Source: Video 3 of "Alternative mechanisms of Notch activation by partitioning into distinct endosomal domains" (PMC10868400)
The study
The authors use cultured Drosophila cells to ask where the receptor Notch sits on the endosome membrane, and how this relates to ligand-independent Notch activation. They alter Notch regulators and ESCRT components, the machinery that moves cargo into vesicles inside the endosome.

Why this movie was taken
It is one of a set of live recordings comparing control cells with altered ones. Here, S2R+ cells were treated with RNAi against Tsg101, an ESCRT-I component. Green is transfected Notch tagged with EGFP in its intracellular domain; red is human Cav1-mRFP, used as a reporter for cholesterol-rich (lipid raft-like) membrane. Yellow is where green and red overlap. A far-red SNAP-2xFYVE endosome marker was also imaged, but no blue is evident in the frames seen. Single panel, spinning disc confocal, average projection of three planes, 25°C. One frame every 10 s; the printed clock (min:s) runs from 00:00 to 06:40, although the caption gives 10 min of imaging. Scale bar 2 µm.

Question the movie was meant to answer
Where are Notch and Cav1 relative to each other on the endosome's limiting membrane, and does this change over time?

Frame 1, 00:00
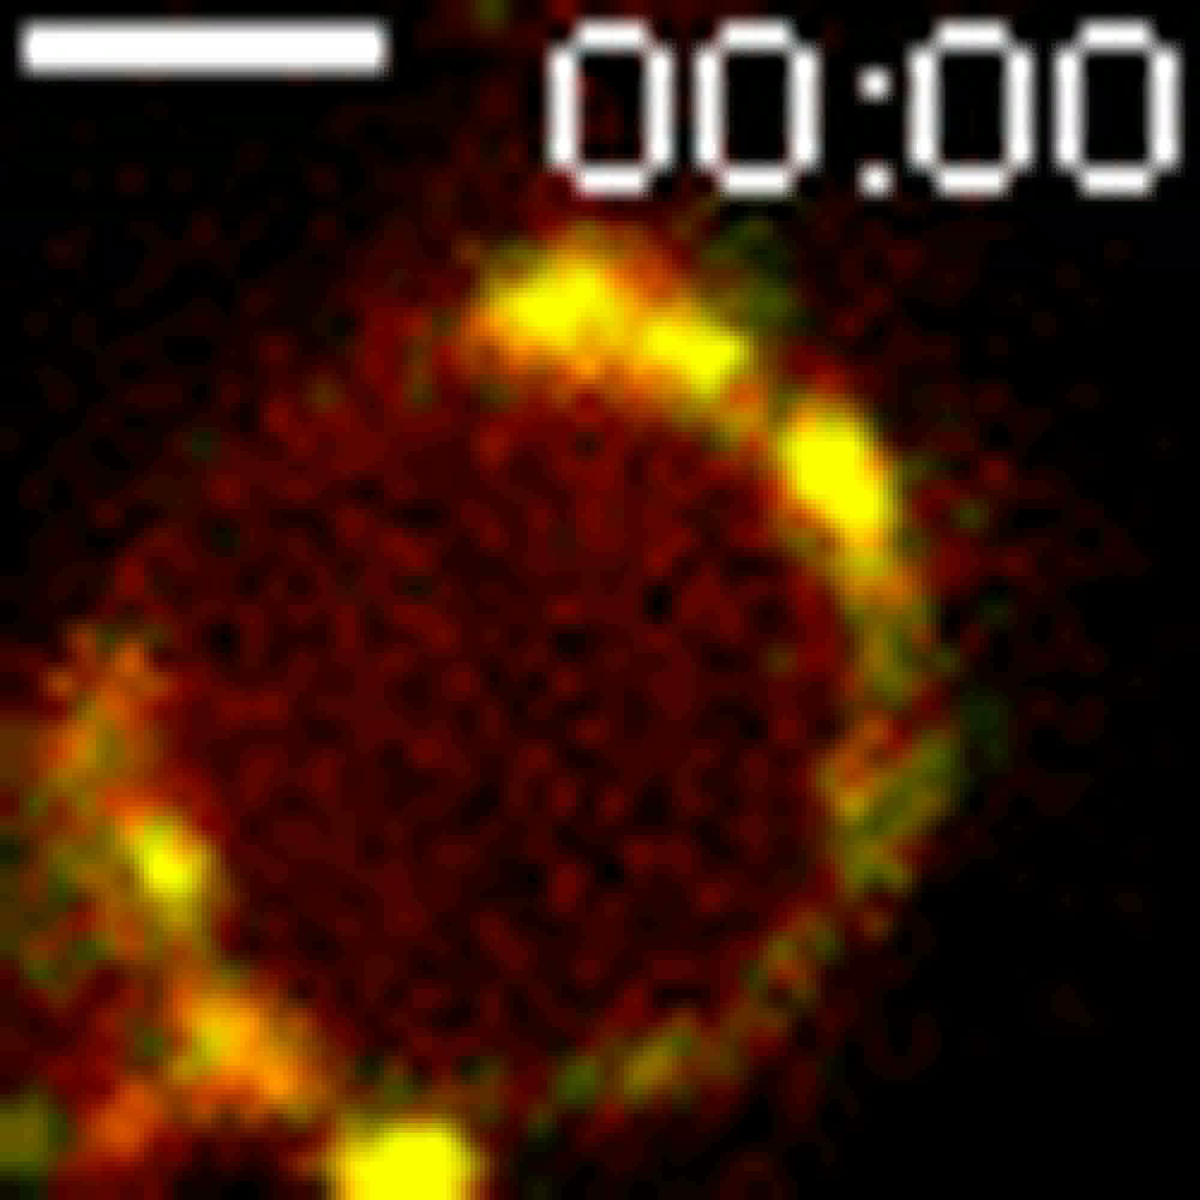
This is a single endosome, about 4.5 µm across, in an S2R+ cell depleted of Tsg101. Notch is a transmembrane receptor. After endocytosis, its intracellular domain, which carries the EGFP here, faces the cytosol for as long as Notch stays on the limiting membrane. Normally ESCRT-0 gathers ubiquitinated cargo, and ESCRT-I, which includes Tsg101, helps pass it to the machinery that buds it into intralumenal vesicles, taking that domain out of the cytosol. In other work, Drosophila cells lacking ESCRT-I accumulate Notch in endosomes and signal without ligand (PMC3981749). The movie asks whether the retained Notch shares Cav1-marked, cholesterol-rich membrane, and how stably.

At the start, Notch lies mainly along the limiting membrane, as expected if sorting is impaired, but unevenly. Several intense patches carry both Notch and Cav1, joined by weaker mixed stretches, and one arc has little of either. Outside the brightest patches Cav1-mRFP is the stronger signal nearly everywhere, including beside the neighbouring labelled membrane, so this may reflect relative label brightness and does not by itself show Cav1 domains that exclude Notch. The lumen holds an even Cav1-mRFP signal about half as bright as the rim, possibly internalised protein or out-of-plane membrane. Its lack of EGFP cannot exclude internalised Notch, because EGFP can be quenched or degraded once intralumenal vesicles acidify or break down. One frame cannot show whether the patches persist.

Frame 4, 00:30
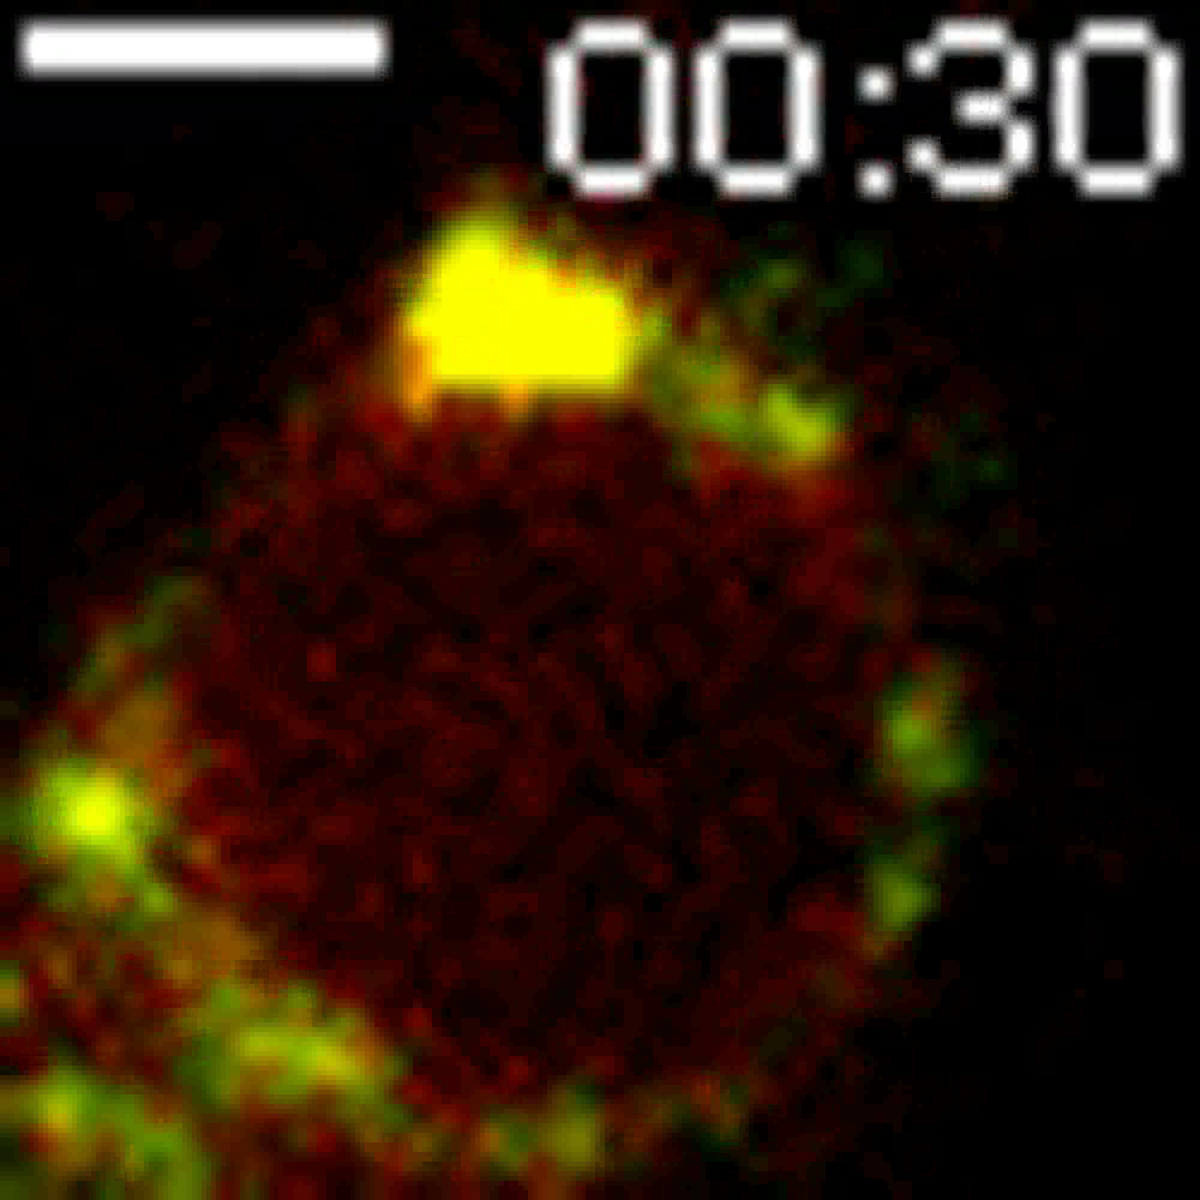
The Notch- and Cav1-bearing patches on this endosome are mobile and change in size within tens of seconds, so they are not fixed scaffolds. One patch grows from about 0.4 to 1.0 µm² over the first 20 s into a large, intense cluster carrying both proteins, and stays strong at 30 s. Its neighbours along the membrane shift and fade, and a bright mixed cluster next to the adjacent labelled membrane persists to 20 s, then is much weaker.

The growth could reflect smaller raft-like domains merging, which would reduce their boundary energy, but I see no clear fusion. Sideways drift into the imaged planes, or a docking labelled vesicle, could also explain it.

Outside the large cluster, the remaining spots still carry both proteins at roughly equal signal. They look more Notch-weighted than at the start chiefly because Cav1-mRFP dims everywhere: its lumenal signal falls about 40% in these 30 s while Notch on the rim shows no such steady fall. This is probably mRFP bleaching and should not be read as Notch leaving Cav1 membrane. Around the rim the two proteins rise and fall together, and Notch stays at the limiting membrane, consistent with impaired sorting.

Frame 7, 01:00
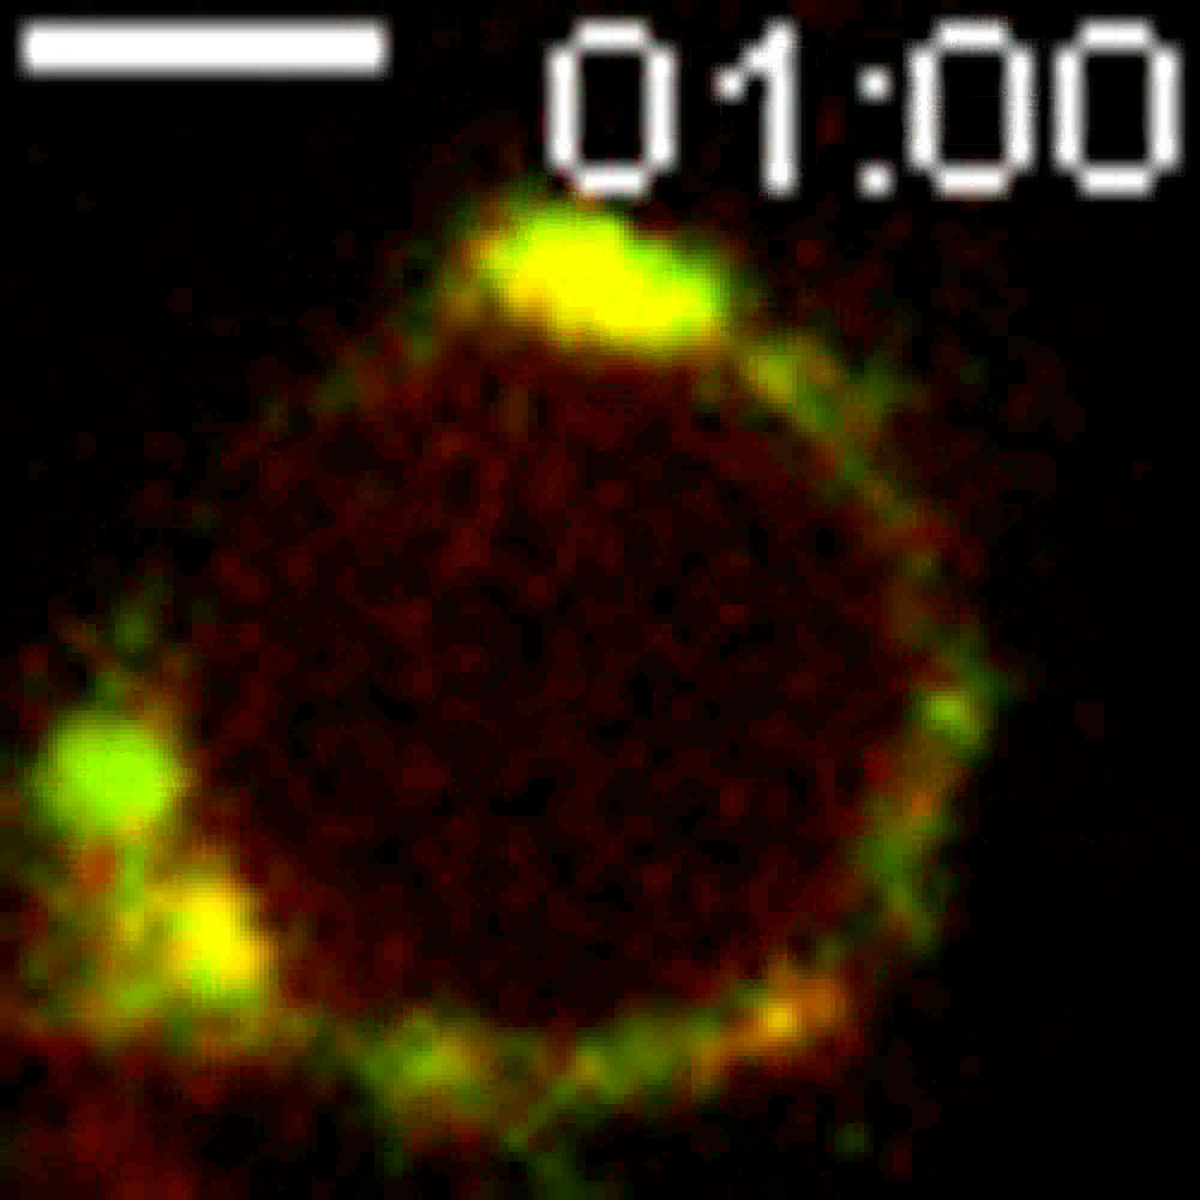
The limiting membrane holds one long-lived Notch/Cav1 domain while smaller domains of differing composition form around it within tens of seconds. The large cluster persists throughout, sliding slightly along the membrane and flattening against it as it shrinks, from about 0.8 µm² at 00:30 to 0.55 µm² at 01:00. A fluid membrane domain, a docked vesicle flattening onto the endosome, or slow movement through focus could each do this, and saturated signal hides its true Notch:Cav1 ratio.

On the far side, a Cav1-rich patch appears by 00:40 with some Notch in it. At 00:50 Cav1 dominates it strongly, with about three times the Cav1-to-Notch ratio of the rim in general, and by 01:00 Notch is stronger there again. Bleaching of mRFP cannot create such a patch, so Cav1 can separate from Notch locally, though here only briefly.

Next to the neighbouring labelled membrane, a round Notch-weighted body enlarges and a mixed cluster condenses beside it from 00:50. These may be docked vesicles or membrane domains. Notch remains on the rim, with no visible sorting inward.

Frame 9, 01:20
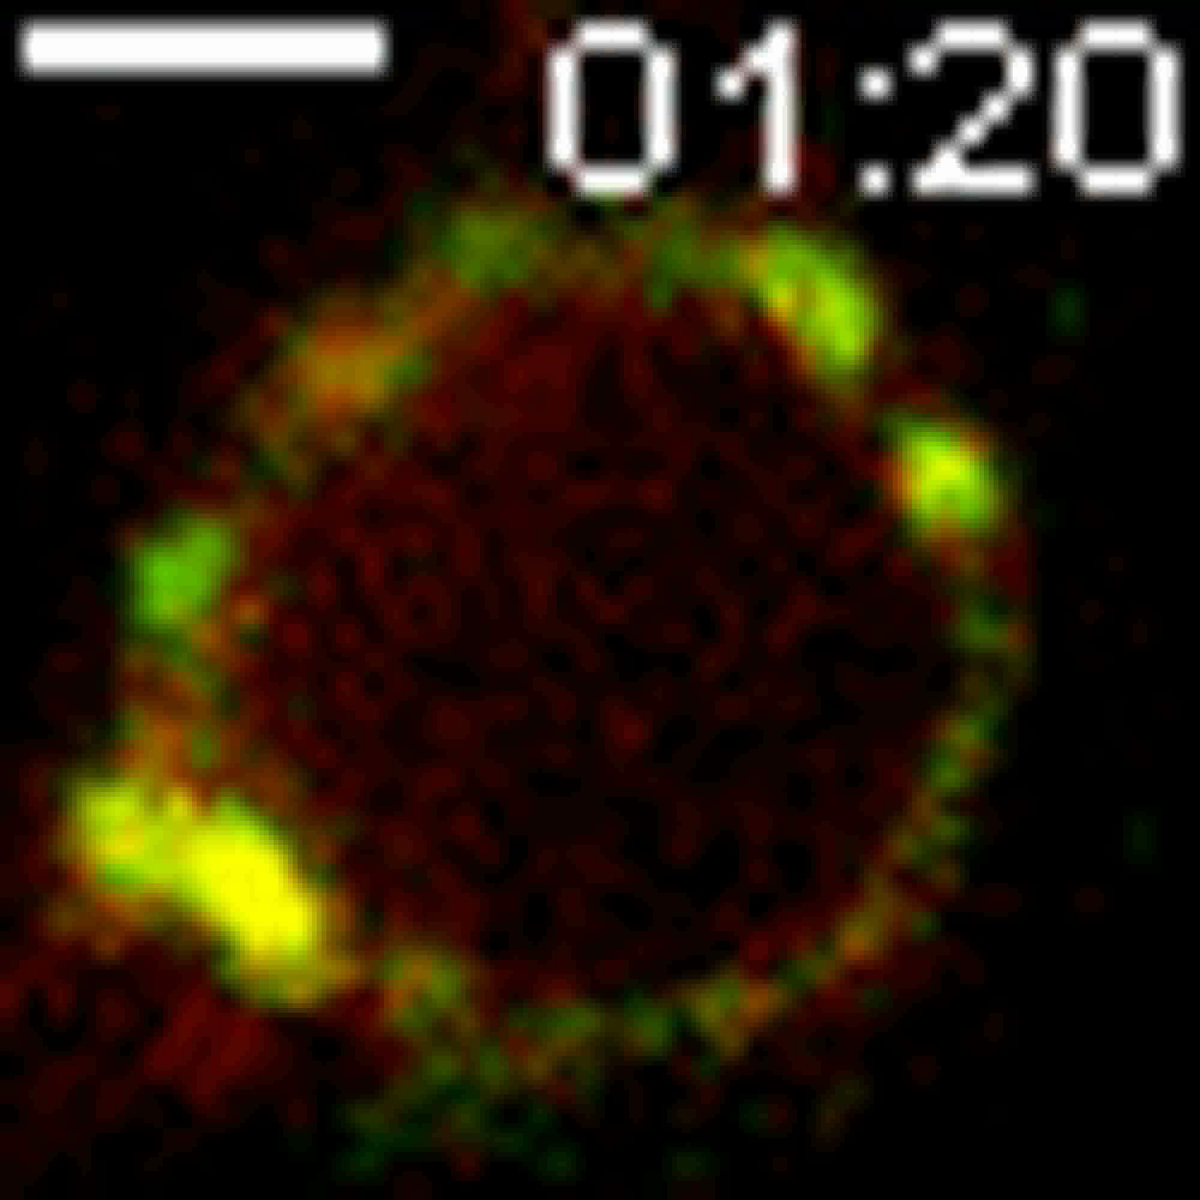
The endosome loses its largest Notch/Cav1 domain from view within about 10 s. At 01:10 the cluster is still intense, with a Cav1-weighted edge on one side and a Notch-weighted strand on the other. By 01:20 only weak membrane signal remains there, flanked by a dim, relatively Cav1-rich patch on the first side and two brighter Notch-weighted patches on the other. The whole endosome shifts by about 0.35 µm in the same 10 s, a large step for this recording so far, so the domain may simply have left the imaged planes. Dispersal with partial unmixing, or departure of a docked vesicle, would look similar.

Because both proteins drop together, Notch cleavage alone cannot explain the loss. Inward budding is also unlikely, since no Cav1 spot appears in the lumen.

Meanwhile, the mixed cluster beside the neighbouring membrane enlarges by 01:10, then elongates along the rim. The far-side Cav1 patch fades by 01:10. Visible Notch-bearing domains thus change quickly, yet at 01:20 Notch can be followed around essentially the whole limiting membrane.

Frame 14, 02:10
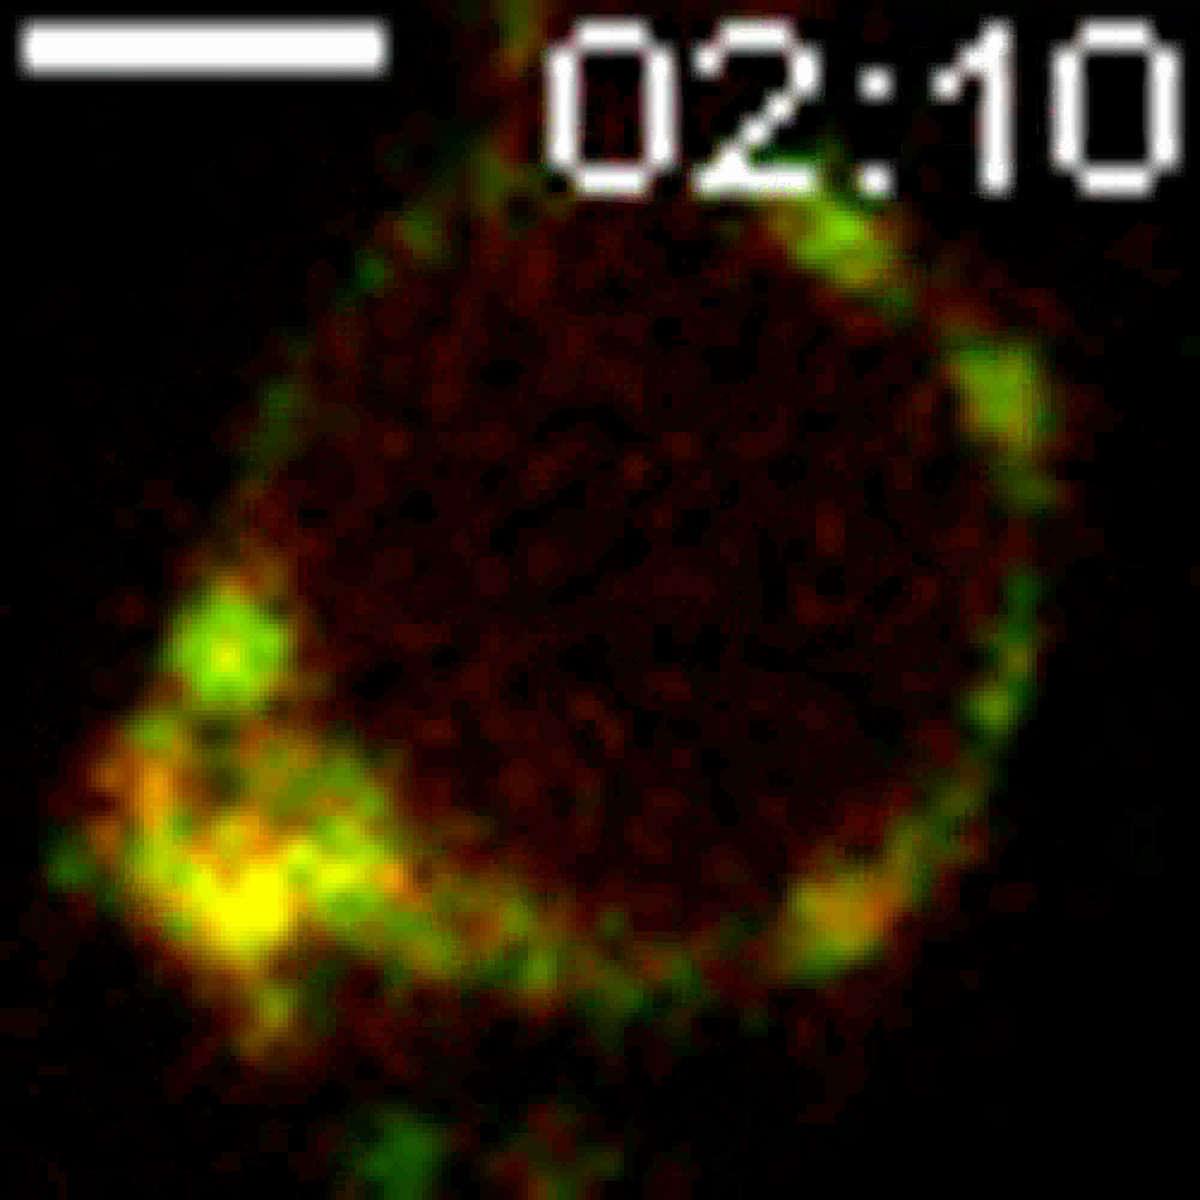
The endosome now has one dominant Notch/Cav1 domain, beside the neighbouring labelled membrane, and its composition changes while it persists. It lengthens along the rim by 01:30, then bends into two limbs by 01:50, the inner Notch-weighted and the outer richer in Cav1. At 02:00 it is broad and Cav1-weighted; by 02:10 an intense mixed focus has returned, with weaker strands around a dark gap and a round Notch-dominated body alongside. Partial unmixing and remixing in a fluid membrane could do this, but so could a small docked endosome with its own lumen. The endosome also tapers toward this site from 02:00, perhaps pulled by a contact or motor-driven tether.

At 01:30, separate Notch-bearing and Cav1-rich bodies lie just outside, so vesicle traffic is plausible, though I see no fusion. Detectable Notch shrinks to about 60% of the rim at 01:40–01:50, mostly through loss along the side running up from the dominant domain and along the adjoining base, while the far side keeps a thin Notch strand and, at 01:50, a small mixed spot. By 02:00 most of the rim is labelled again, which favours focus or movement over true loss. Notch stays on the limiting membrane but does not outline all of it.

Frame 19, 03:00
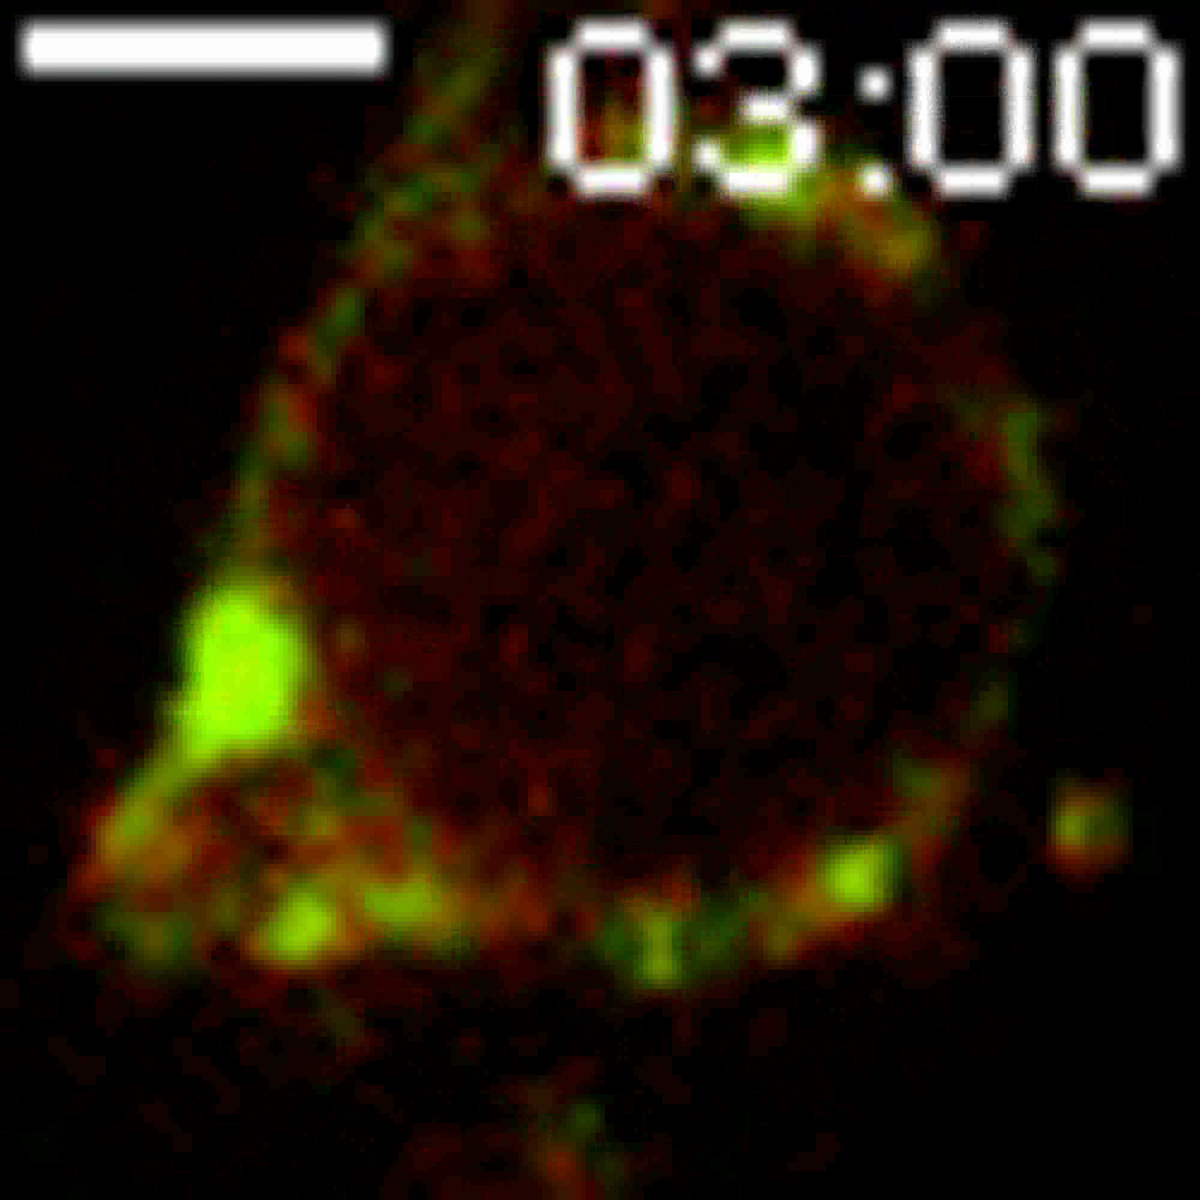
The dominant Notch concentration moves from the mixed domain to the neighbouring Notch-weighted body, while Cav1 becomes conspicuous separately. The intense Notch/Cav1 focus is gone by 02:20, leaving a dimmer mixed band along the rim that breaks into smaller spots by 03:00. The Notch body enlarges, dims and stretches at 02:30, then stays intense from 02:40. It may gather Notch from that band, but I see no transfer, and delivery or movement into focus could also brighten it. Some Cav1 remains inside it, so the segregation is incomplete.

A Cav1-rich, Notch-poor body lies just outside from 02:20 to 02:50. By 03:00 a mixed strand runs from the Notch body toward that place, enclosing a darker space against the endosome. This favours a docked compartment with its own lumen over unmixing within one membrane, with Notch probably concentrated near the contact.

On the far rim, a Cav1-bearing stretch appears at 02:30–02:40, then weakens, while a small mixed spot lasts from 02:30 and becomes Notch-weighted. Notch domains therefore differ in lifetime.

